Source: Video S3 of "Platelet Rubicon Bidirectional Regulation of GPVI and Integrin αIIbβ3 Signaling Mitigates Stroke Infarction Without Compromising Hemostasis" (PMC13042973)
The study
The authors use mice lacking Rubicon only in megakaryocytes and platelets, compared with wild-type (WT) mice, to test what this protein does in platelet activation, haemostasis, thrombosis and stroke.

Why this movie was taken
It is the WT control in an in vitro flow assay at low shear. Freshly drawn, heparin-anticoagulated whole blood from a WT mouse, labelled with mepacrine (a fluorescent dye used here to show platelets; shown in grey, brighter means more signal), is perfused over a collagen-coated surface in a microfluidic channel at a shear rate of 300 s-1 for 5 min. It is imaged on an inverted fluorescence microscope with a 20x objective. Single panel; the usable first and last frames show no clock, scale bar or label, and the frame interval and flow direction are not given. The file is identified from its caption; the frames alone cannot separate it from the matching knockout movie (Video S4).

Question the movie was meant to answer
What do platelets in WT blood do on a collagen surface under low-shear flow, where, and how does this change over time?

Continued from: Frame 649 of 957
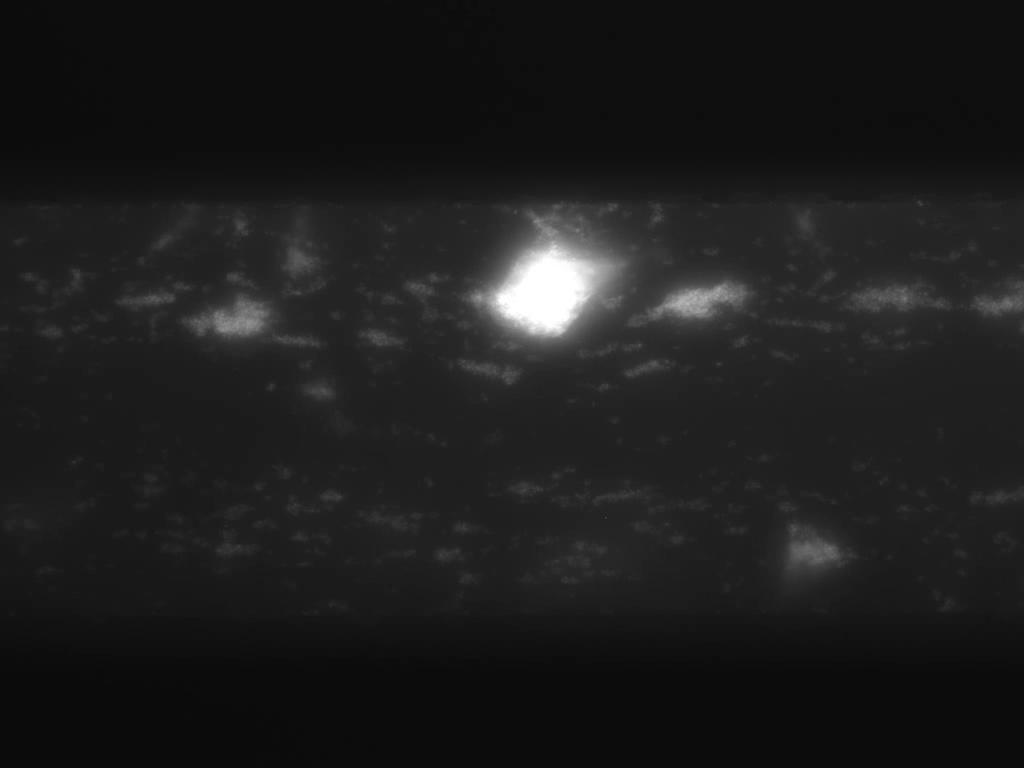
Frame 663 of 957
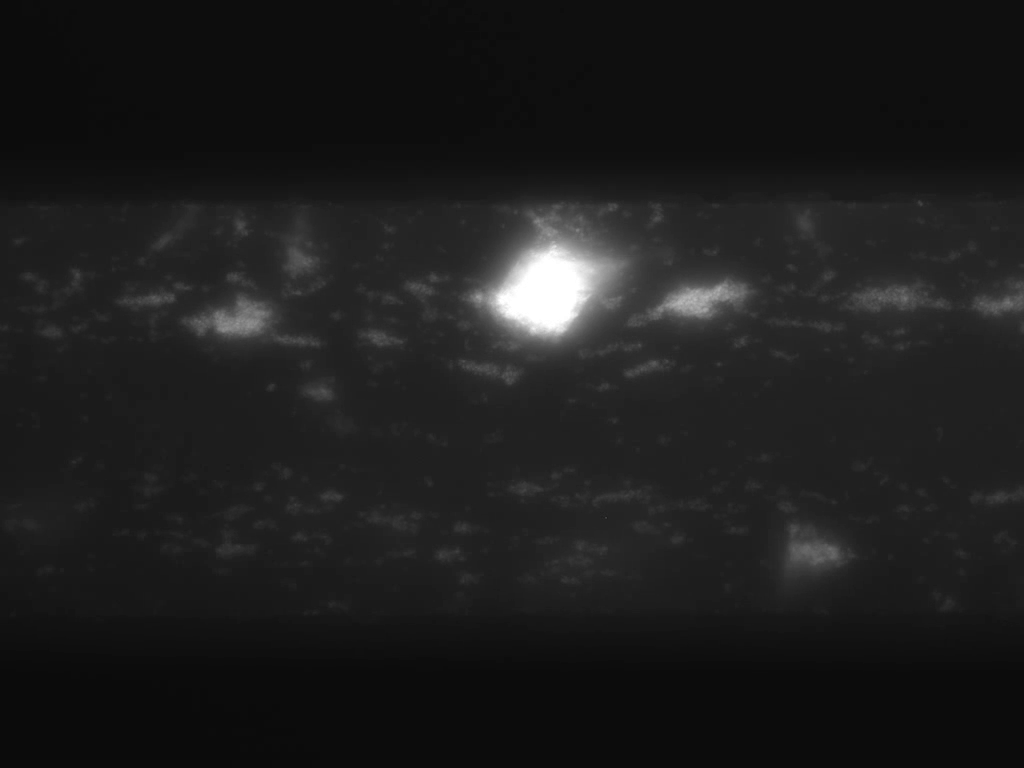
The platelets hold the thrombi in place with little visible growth or loss over this short step, about 4 s if the movie spans the 5 min evenly. The main thrombus keeps its saturated mepacrine core and blunt outline, which widens by only a few per cent, and its tapered neighbour and the sparser-half triangle keep their shapes.

The rounding and tail growth seen by frame 649 are therefore slow. That fits gradual tightening and cell-by-cell αIIbβ3-mediated recruitment better than sudden collapse or capture of large clumps, although saturation could hide stacking in the main thrombus. Another faint blurred streak crosses part of the sparser half at about frame 661 and leaves nothing behind, so bodies in the stream can pass over these deposits without being caught. No aggregate visibly slides or sheds a piece, so its adhesive bonds still withstand this shear. The stalled deposits and nearly bare midline also persist, and this interval adds little to settle the flow direction.

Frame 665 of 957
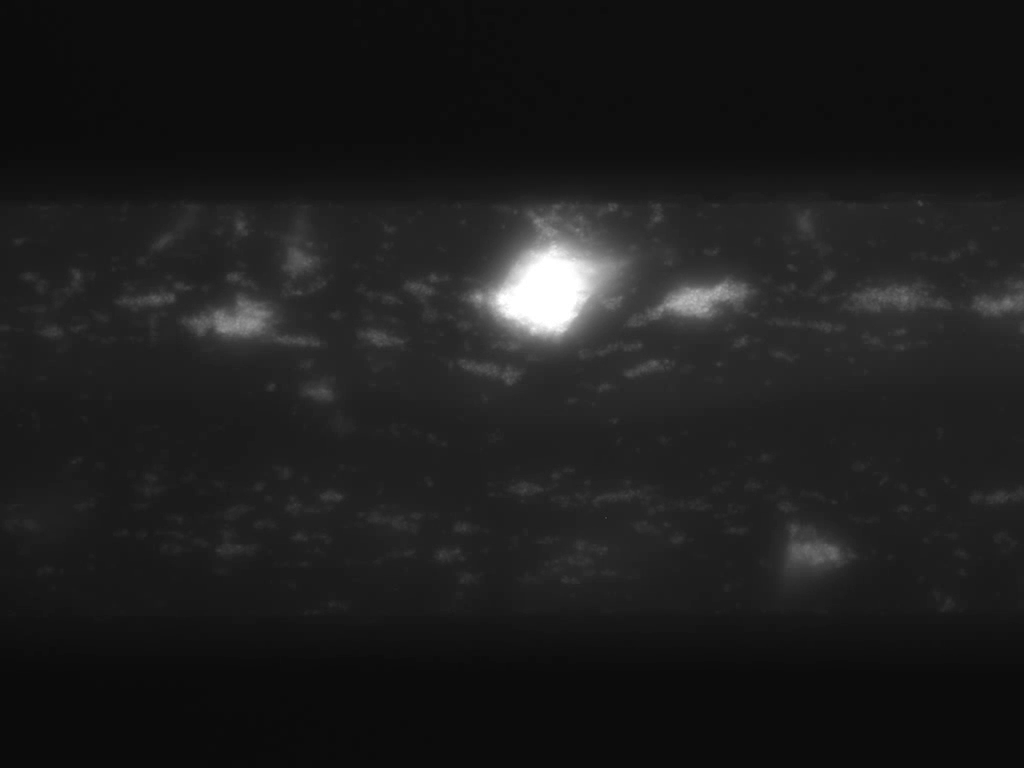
A faint, motion-blurred body passes over the attached platelets without joining them: at frame 665 a band of mepacrine signal runs along the whole visible channel between the midline and the fuller half, bending around the midline-facing flank of the main thrombus. Its length within a single exposure means it travels with the fast stream well above the surface. It is probably a platelet aggregate or leukocyte clump, perhaps shed upstream, though a thread of brighter blood would look similar. The bend suggests that the thrombus, or whatever irregularity it grew on, pushes the stream aside.

The surface itself does not change over this very short step, about 0.6 s if the movie spans the 5 min evenly. The main thrombus, its tapered neighbour and the sparser-half triangle keep their outlines, and no piece leaves them. Even the small stalled deposits hold position, so platelets with little shelter from their neighbours also resist drag at this shear, probably through α2β1 and GPVI on collagen and αIIbβ3 between cells. The interval is too brief to test whether thrombus and tail growth continue.

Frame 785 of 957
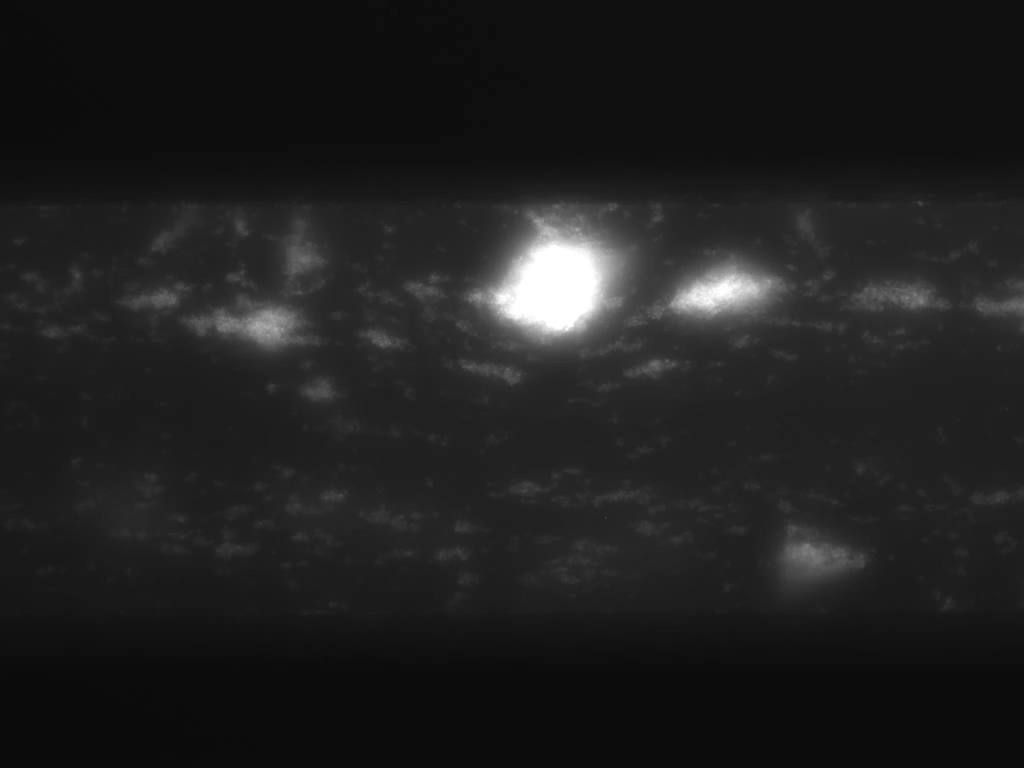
The main thrombus grows faster: the platelet mass becomes rounder and bulkier, gaining about a quarter in outline, fills in beside its tapered neighbour and carries a wider mepacrine halo, though glare from the saturated core may exaggerate its width. Stacking therefore still outweighs any compaction.

The tapered neighbour brightens steadily, most clearly after frame 745, as its bulk moves away from the thrombus and the end facing it thins. Drag may be stretching or slowly creeping the mass while αIIbβ3 captures platelets in its wake. The large aggregate on the thrombus's other side and the sparser-half triangle also extend toward that same end.

A single bright, round cell, probably a leukocyte or an isolated platelet clump, enters at the opposite end near frame 673 and moves along the surface toward that end in small hops for about 13 s, until it is lost near frame 715. In the sparser half, a blurred patch drifts the same way. Such movement of surface-bound bodies makes this end very probably downstream.

Blurred streaks now cross the field repeatedly, notably near frames 683, 707 and 725, in both halves of the channel. They fit aggregates shed upstream and swept past in the stream, and they leave no lasting deposit. Most small deposits stay fixed, and the midline remains sparse.

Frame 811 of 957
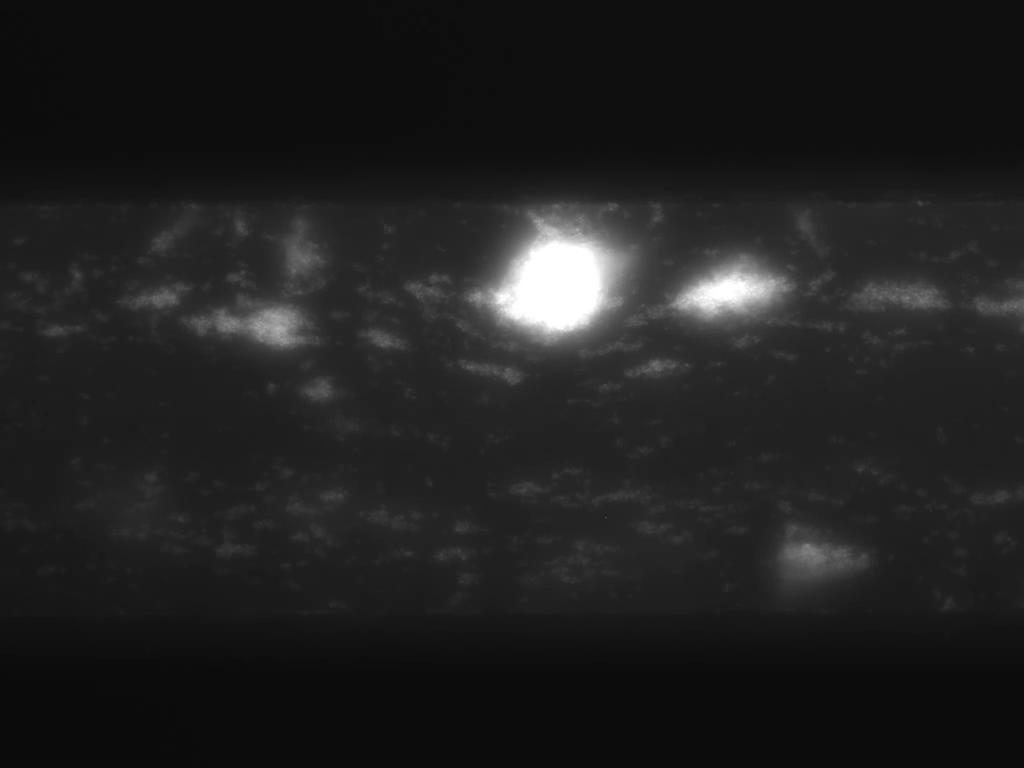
The main thrombus is still gaining platelets, now mostly on the side facing its tapered neighbour. The saturated core edges outward there, and a faint, wedge-shaped mepacrine haze develops beyond it. Glare from a saturated core should spread more evenly, so this lopsided haze more likely marks platelets held loosely above focus. If that side is downstream, as the other tails suggest, slower flow in the thrombus's lee would give newcomers time to bind through αIIbβ3 while ADP and thromboxane A2 linger.

The tapered neighbour brightens and its bulk shifts slightly farther from the thrombus, with its near end barely following, which fits stretching plus capture at its far end better than sliding of the whole mass. The dense end of the large aggregate on the thrombus's other side and the tip of the sparser-half triangle advance the same way by small amounts. Meanwhile the small deposits stay fixed, so this is not stage drift. No visible piece detaches, and the midline remains sparse.

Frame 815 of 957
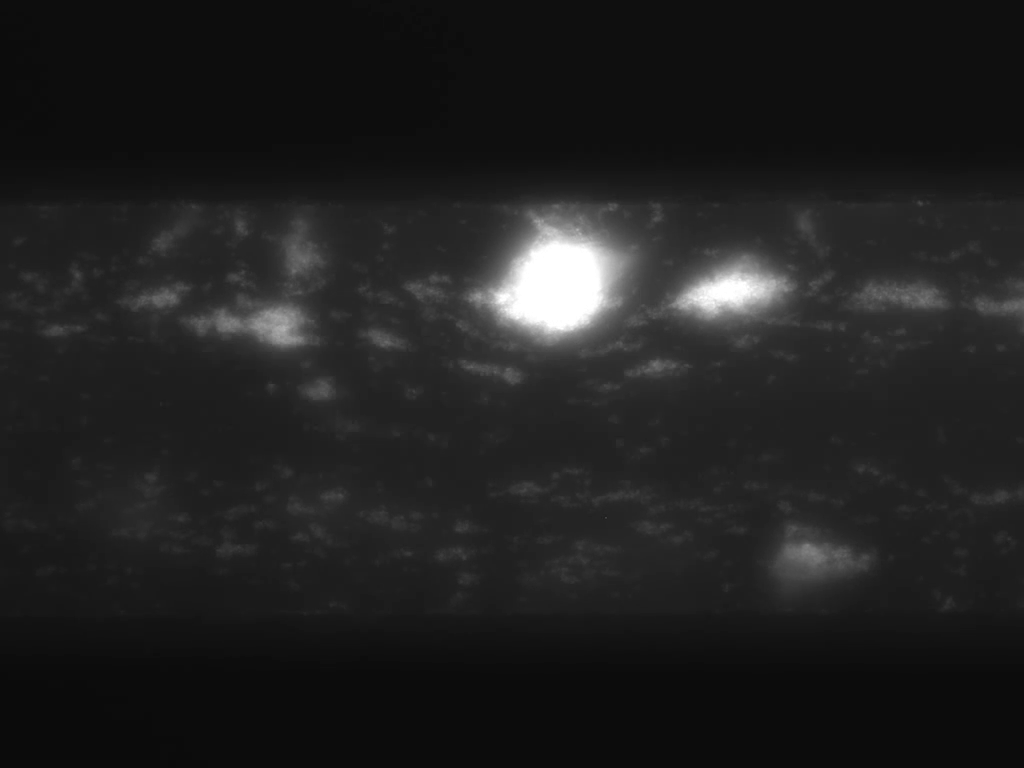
A large body labelled by mepacrine sweeps past the attached platelets without joining them: at about frame 813 a broad, blurred streak, far brighter than the earlier ones, runs the whole visible length of the channel, and it is gone by frame 815. It was most likely a large platelet aggregate or embolus carried by fast flow well above focus and smeared by motion during the exposure; a leukocyte clump or a brief pulse of brighter blood is also possible. Its path lies near the midline at the end I take as upstream, swings into the fuller half, and dips back around the midline-facing flank of the main thrombus. The dimmer streaks bent there too, so the stream is probably deflected around that thrombus or the irregularity beneath it. One smeared frame cannot give the direction of travel.

The visible thrombi are an unlikely source, because the streak spans the whole field and the main thrombus, its tapered neighbour and the sparser-half triangle remain whole. Passing close by is therefore not enough for capture: without contact with activated αIIbβ3 or exposed collagen, even a large body is swept on. The midline gains no lasting deposit, and existing adhesions hold.

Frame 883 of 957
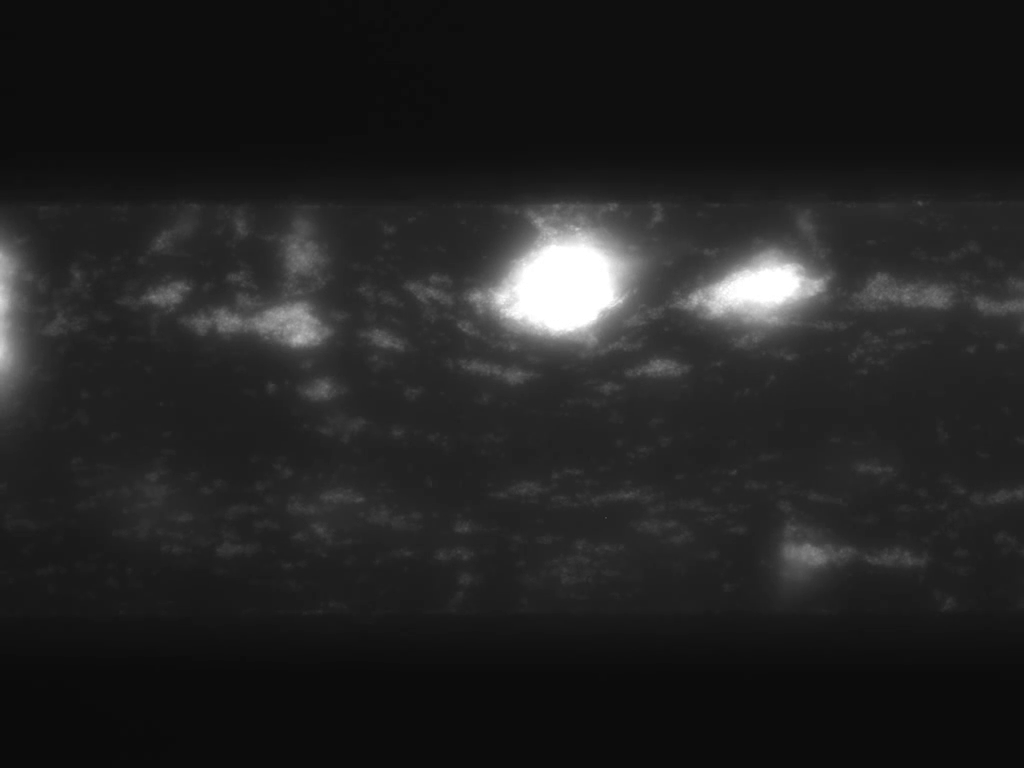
The platelets in the sparser-half triangle are yielding to drag, and a piece breaks away. Its tip first lengthens slowly while its bulk thins. Then, between frames 867 and 871, in little more than 1 s, the tail is pulled out into a streak joined to the body by a thin neck, a blurred plume spreads beyond its tip, and a rounded clump appears farther along the channel and is gone by frame 873. Mepacrine signal around the triangle falls by about 9% in the same step. Loosely bound outer platelets have thus been carried off as a small embolus; αIIbβ3 links there seem weaker than the body's anchorage to collagen. The fragment leaves toward the tail's tip, which is strong evidence that this end is downstream.

The main thrombus broadens modestly toward its tapered neighbour, while the neighbour's core saturates and its bulk shifts the same way, which fits continued capture plus stretching. Further blurred streaks cross the field, for example near frames 835 and 877.

From about frame 849 a large, very bright mass advances into view at the upstream end, in the fuller half. It is probably another platelet thrombus creeping or growing along the flow. Such an off-field thrombus could have released the body seen at frame 813. Most small deposits hold.

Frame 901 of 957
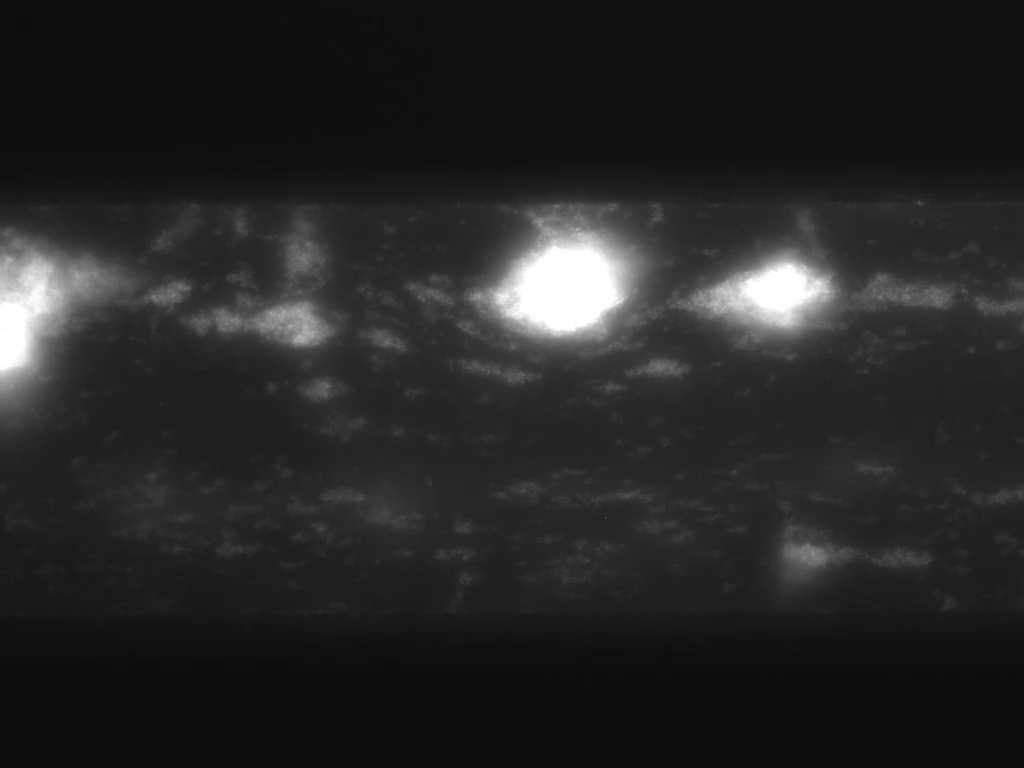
The platelets in the large mass entering beside the fuller half are being drawn downstream by drag. Its front creeps forward until about frame 895, then a dimmer wedge stretches out from its wall-side part, reaching almost to the nearest small aggregate by frame 901. That takes only about 2 s if the movie spans the 5 min evenly, too fast for cell-by-cell recruitment, so I now favour deformation and creep over the growth I also allowed at frame 883. Loosely packed outer platelets with weak αIIbβ3 links are probably yielding, while the denser, still saturated midline-facing part lags. The mass moves far slower than free blood, so it probably remains tethered, possibly to collagen out of view.

The tapered neighbour's bright core shifts the same way and rounds up as its trailing end dims, which fits platelets redistributing under drag. In the sparser half, a faint blurred patch moves downstream between about frames 893 and 897 and then stays in place, probably a loose clump above focus that has been caught by the deposits there. Blurred streaks also pass near the midline from about frame 897 without stopping. The main thrombus and the triangle change little, and no piece is seen to detach.

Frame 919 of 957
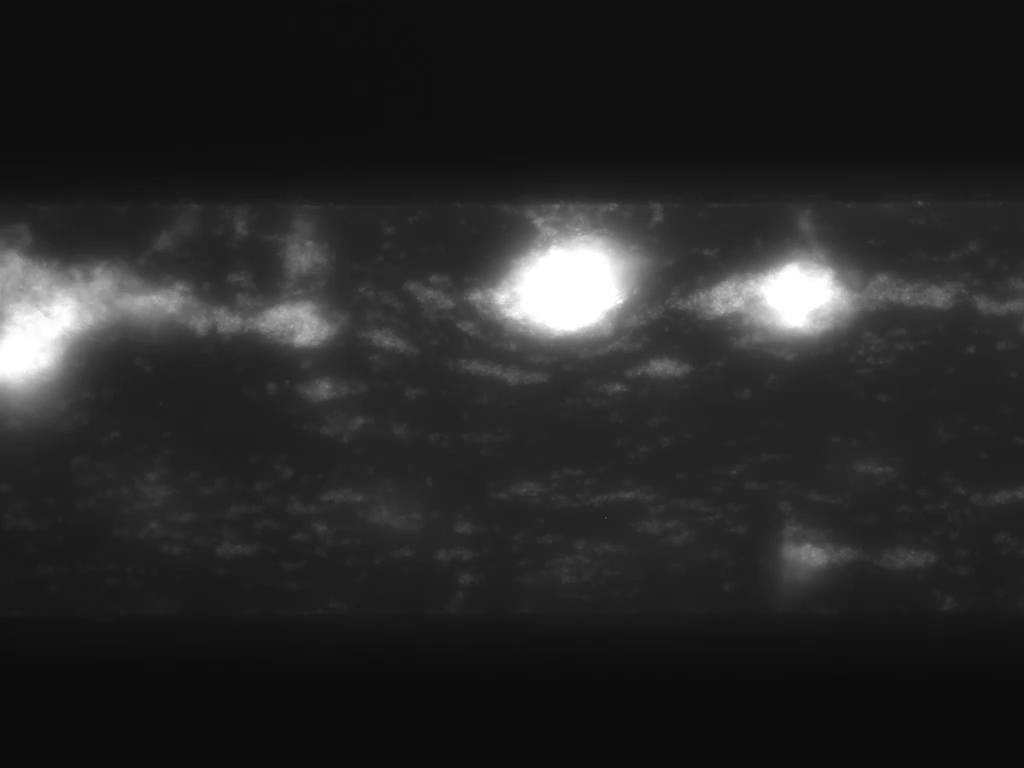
The platelets of the incoming mass keep being pulled downstream and now bridge onto aggregates already fixed to the collagen. Its dim wedge reaches the nearest small aggregate by about frame 907, then extends past it to meet the tail of the large aggregate beyond by frame 919. The saturated midline-facing part, which lagged at frame 901, creeps on as well, so the body as well as its loose outer layer is moving. The two aggregates stay put as the wedge overlaps them, so their anchorage to collagen holds. Activated αIIbβ3 could link the platelets through fibrinogen, but simple overlap above the surface would look similar. The wedge's blur gives way to grainier mepacrine signal, perhaps as platelets settle toward the focal plane.

At about frame 915 a faint smear runs downstream from the mass's wall-side shoulder to the flank of the main thrombus, and a small flap seen on that shoulder just before is gone. A loose piece probably broke away and was swept off, though a body passing from upstream would look similar.

The tapered neighbour's core shifts the same way while its trailing platelets stay behind, again favouring internal yielding over whole-mass sliding. The streak beyond the triangle and the main thrombus barely change, suggesting firmer cohesion or anchorage in the latter.

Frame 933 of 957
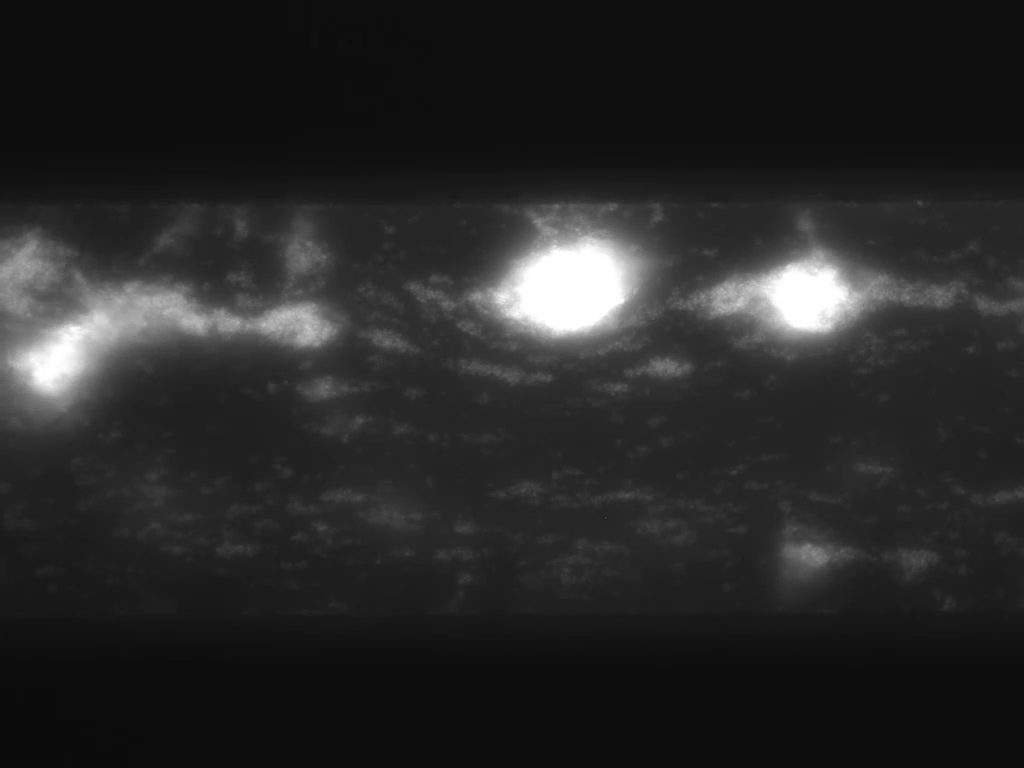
The platelets of the incoming mass are being drawn out into a narrower limb that stays joined to the fixed aggregates. Its bright, midline-facing part advances steadily through the whole interval, faster than before frame 919, and its rear end comes into view. This makes the out-of-view collagen anchor I suggested at frame 901 less likely; the mass is probably held weakly by collagen beneath it or by the wedge and the aggregates it meets. If the wedge carries load, αIIbβ3-fibrinogen links rather than mere overlap would be needed, though this is still inferred.

A dark gap opens between the limb and a grainy wall-side patch, which stays behind. Platelet-platelet links there have probably parted while the patch keeps its own hold on the surface. The limb also loses mepacrine saturation, consistent with stacked platelets spreading into a thinner layer or lifting from focus; no piece is seen to leave.

The tapered neighbour's core inches the same way. The streak beyond the triangle folds at about frame 931: its near end is drawn in and it gathers into a shorter, wedge-shaped clump while its neck to the triangle thins. The main thrombus holds.

